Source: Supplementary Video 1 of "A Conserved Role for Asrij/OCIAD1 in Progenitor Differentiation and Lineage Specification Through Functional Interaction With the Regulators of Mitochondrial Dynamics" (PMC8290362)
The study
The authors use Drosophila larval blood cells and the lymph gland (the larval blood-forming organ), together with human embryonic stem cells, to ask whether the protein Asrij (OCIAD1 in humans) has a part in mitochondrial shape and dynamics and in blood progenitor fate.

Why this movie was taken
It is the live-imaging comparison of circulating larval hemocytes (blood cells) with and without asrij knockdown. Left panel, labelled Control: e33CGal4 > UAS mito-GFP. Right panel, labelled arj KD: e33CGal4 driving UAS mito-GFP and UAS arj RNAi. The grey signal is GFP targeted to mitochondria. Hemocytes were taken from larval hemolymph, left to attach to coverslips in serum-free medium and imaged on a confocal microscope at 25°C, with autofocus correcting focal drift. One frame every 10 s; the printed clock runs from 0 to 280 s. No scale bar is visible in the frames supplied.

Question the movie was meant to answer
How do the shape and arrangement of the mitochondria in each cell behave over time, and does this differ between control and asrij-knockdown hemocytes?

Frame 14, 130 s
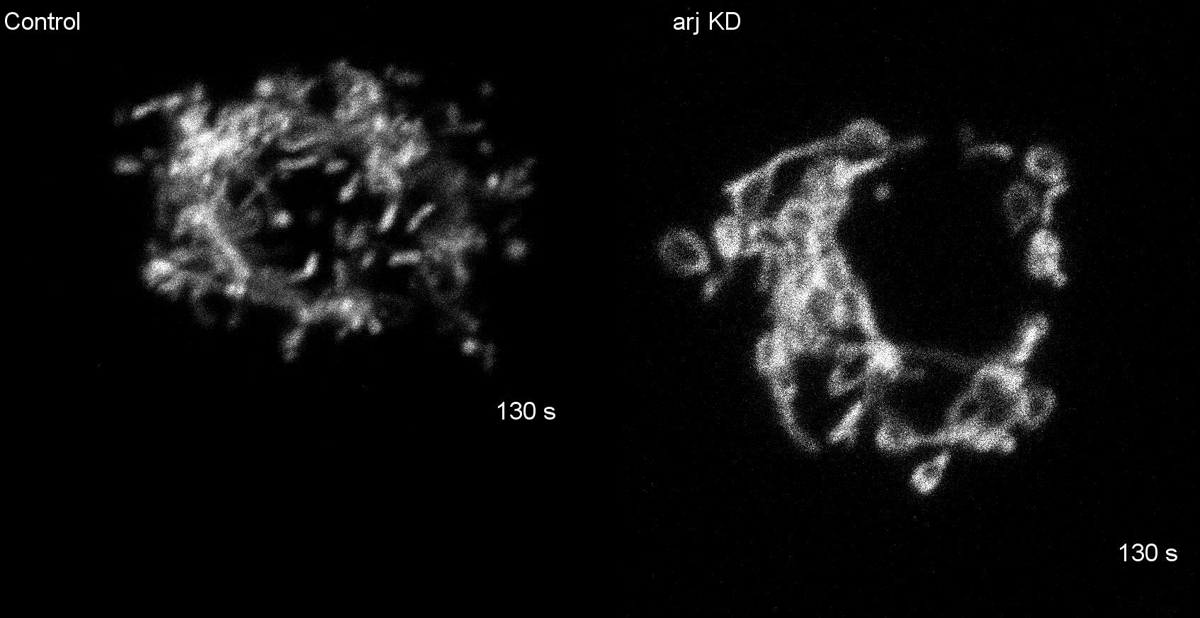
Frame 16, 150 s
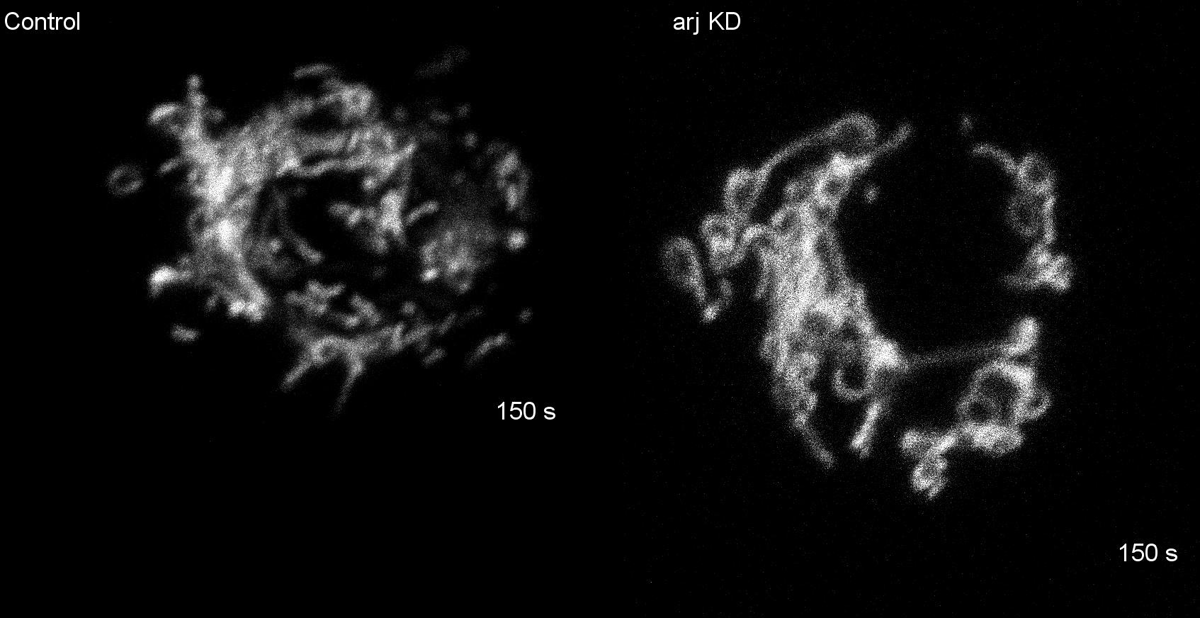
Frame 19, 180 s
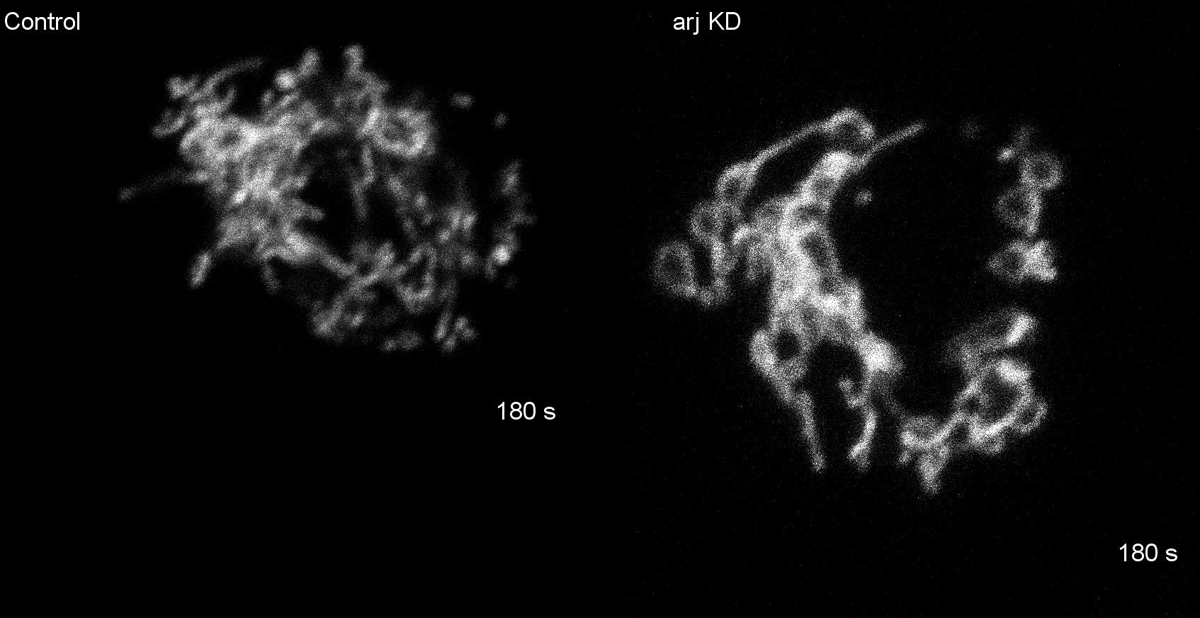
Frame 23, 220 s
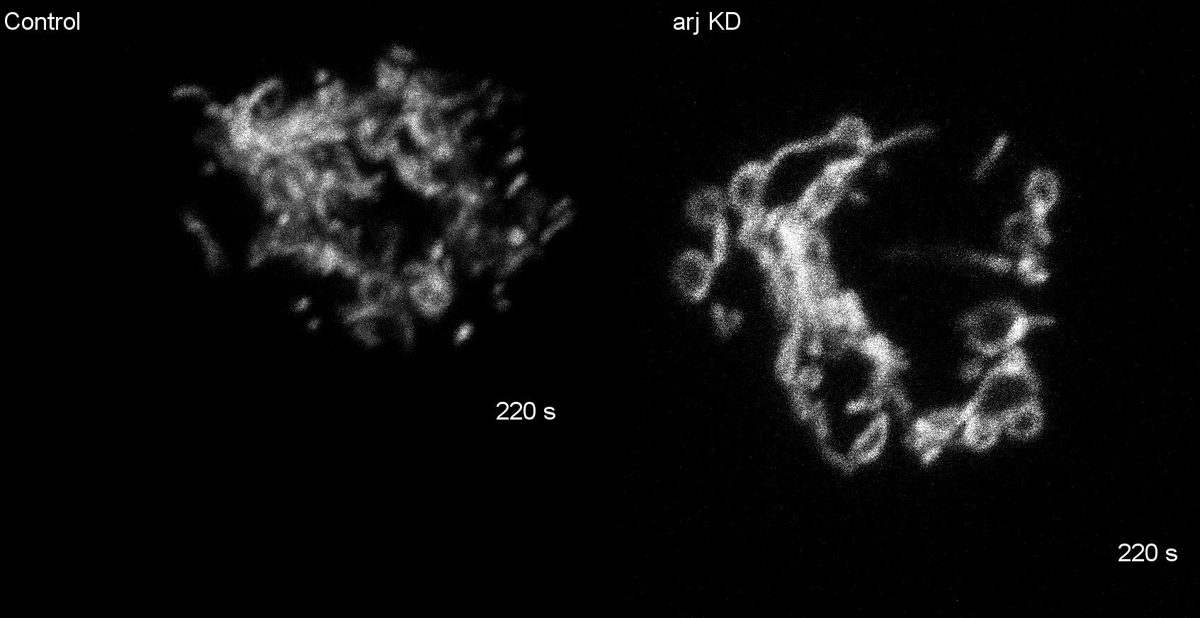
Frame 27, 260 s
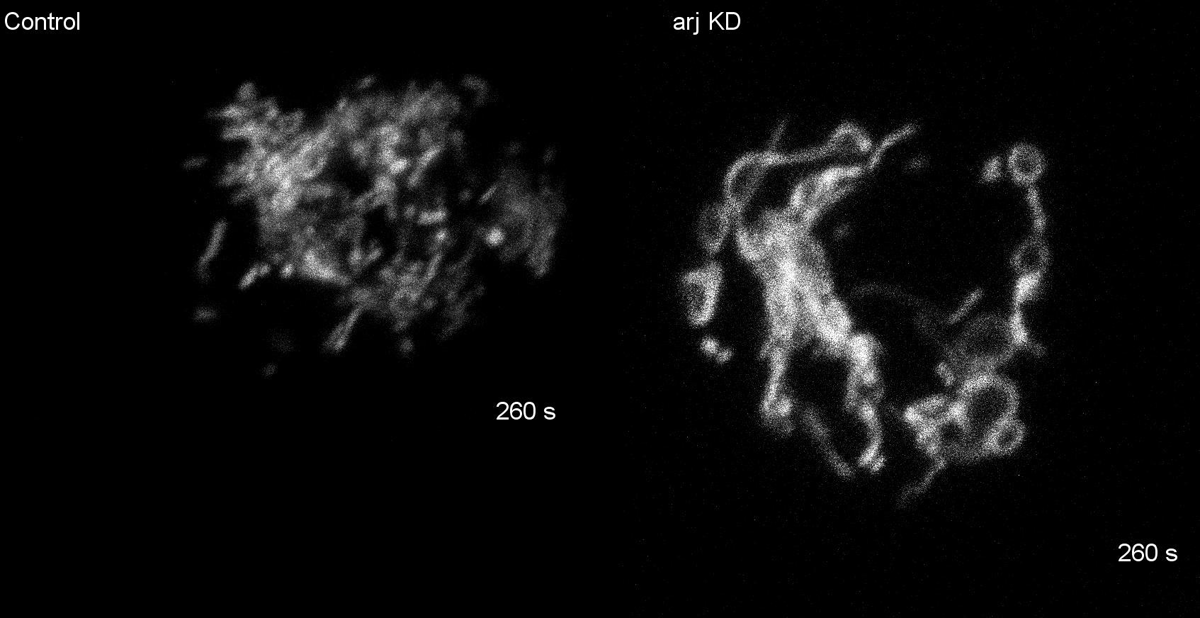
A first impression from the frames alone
Bulbs and rings sit at bends, bases and ends of knockdown tubules and persist, resembling the mito-bulbs of fission-deficient cells. The frames show a bulb forming at the tip or apex of the arched tubule by about 130 s. It stays in that place to 280 s while the tubule bends, and a second ring forms at the tubule's base. More rings sit at the ends of other tubules. Passing curls would be expected to come and go, and one ring across the empty region does. The apex bulb does not. In mammalian cells with reduced Drp1, persistent bulbs holding clustered mtDNA nucleoids are known. If these are the same structure, Asrij loss would affect nucleoid distribution as well as tubule length. That link is a guess. A tubule wrapped around a vesicle or droplet, or a swollen segment, would look similar.

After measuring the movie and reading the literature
Hollow mitochondrial rings persist in one asrij-knockdown blood cell
In the one fly blood cell shown with asrij knocked down, some mitochondria form hollow rings under a micrometre across, a few lasting for minutes; they look more like known ring or cup shapes than solid DNA-filled bulbs, and one cell cannot tell whether losing asrij is the cause.

What would decide the first reader's idea, a DNA label, electron microscopy, more cells and a Drp1 knockdown, is not available. Everything here rests on one knockdown and one control cell.

In that knockdown cell, mitochondria do form round, hollow profiles and some last for minutes. The same detector finds 3.34 isolated rings per frame there and 0.59 in the control; 8 of 25 knockdown tracks and 0 of 15 control tracks span five frames or more. The control is more mobile and loses 56% of its signal against 20%, so I tested both. With brightness equalised the counts are 2.90 and 0.55 per frame, with 5 of 26 and 0 of 14 lasting tracks. Thinned to control-like motion, the knockdown still keeps two or three tracks of three steps where the control has none, although those series are short.

The main example is weaker. The 'bulb' on the arched tubule begins at frames 11-12 as a bend, looks closed, opens, becomes compact, and ends as an inverted U. Its rim is broken down to 0.29-0.49 of the median in several frames, against 0.66-0.76 for a closed ring. It stays in place but not in form. Against my reading, its centre is nearly as bright as its rim at frames 14, 24 and 26, so a small filled swelling there is not ruled out.

For the isolated rings the mito-bulb reading is not supported. Matrix GFP should fill a swelling, yet well-fitted rings have a centre at 0.26-0.49 of the rim; a simulated filled sphere gives about 1.0, a thin shell or tilted ring covers the measured range. One ring shows as a rod for one frame and then returns. A cup, a donut, or a mitochondrion wrapped round something would fit; choosing among them is inference. Described mito-bulbs are swollen and nucleoid-rich.

Such rings are known. Uncoupled mitochondria take this shape within minutes, and donuts accumulate in worm drp-1 mutants, the nearest result. Impaired fission is thus possible, but untested. Stress is as good a candidate: the knockdown's ring count rises from 1.60 to 3.90 per frame during imaging. Ordinary cell-to-cell variation is also open.

The source prints this cell with its rings visible but does not describe or count them. What is left as new is small: one asrij-knockdown hemocyte with lasting hollow rings, worth counting in the authors' other recordings.

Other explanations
1. Drp1-type mito-bulbs with clustered nucleoids, about 0.1. For: persistence; position on tubules; apex filled-looking at frames 14, 24, 26; longer mitochondria on asrij loss in the source. Against: isolated rings are hollow in matrix GFP and the apex opens. A GFP-poor core is not excluded; needed test (DNA label) not available.
2. Mitochondrion wrapped round a vesicle, lysosome or droplet, about 0.2, overlapping with cups. For: round, hollow, similar sizes, hemocyte. Against: one ring appears as a rod for a frame. No second label.
3. Explant, light or serum-free stress, with or without genotype, about 0.45 for a contribution. For: ring count rises from 1.60 to 3.90 per frame; rings are a known stress form. Against: a ring is present at frame 1, and the control, stated to be handled the same way, stays at 0.50-0.67 per frame.
4. Motion and bleaching alone, about 0.1. Tested: the difference in count remains after brightness equalisation, and KD thinned to control-like motion keeps 2-3 tracks where control has 0. The thinned series are only 7-8 frames, so this is a weak test.
5. Cell-to-cell variation, not genotype: cannot be excluded with 1 vs 1 cell.
6. Tubules seen end-on: unlikely for isolated rings, about 27 px across versus 5-10 px tubules.

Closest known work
Nearest: PMC10624822 (opened), donut mitochondria accumulate in C. elegans drp-1 and pink-1 mutants, absent in fzo-1. Same: rings linked to lost fission. Differs: worm, other genes, not ring tracking. Left as new: hollow rings in an asrij-knockdown fly hemocyte, 1 cell, some tracked for minutes.
PMC5762872 (opened): CCCP makes tubules look like rings within minutes, mostly indented spheroids. Differs: drug, mammalian cells.
PMC7993880 (opened): A549 mito-bulbs, swollen, up to 3-5 um, clustered nucleoids, stable over 4 h. Differs: bigger, contiguous matrix.
PMC8290362 (source, opened): longer, less dynamic mitochondria on asrij loss; no ring description.
PMC9009118 (opened): damaged mitochondria and raised ROS in asrij KO mouse HSCs; shape not checked.
PMC8154037 (not opened; abstract): OCIAD1 is needed for Complex III assembly.

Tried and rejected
The template detector missed many visible KD rings; replaced by the ray detector. Seeded fits failed on some frames (lower right 20, 27, 29, apex 29; a check: right 25, left 25), and the frame-29 apex circle in a check was misplaced (centre on the wall); not used. Checks returned no output and are not used. Rejected: solid bulbs for the isolated rings; frozen frames; rings unique to KD; apex as a steadily closed bulb; brightness as sole cause of the difference. Hemocyte and Drp1-ring searches gave no direct match by title or abstract.

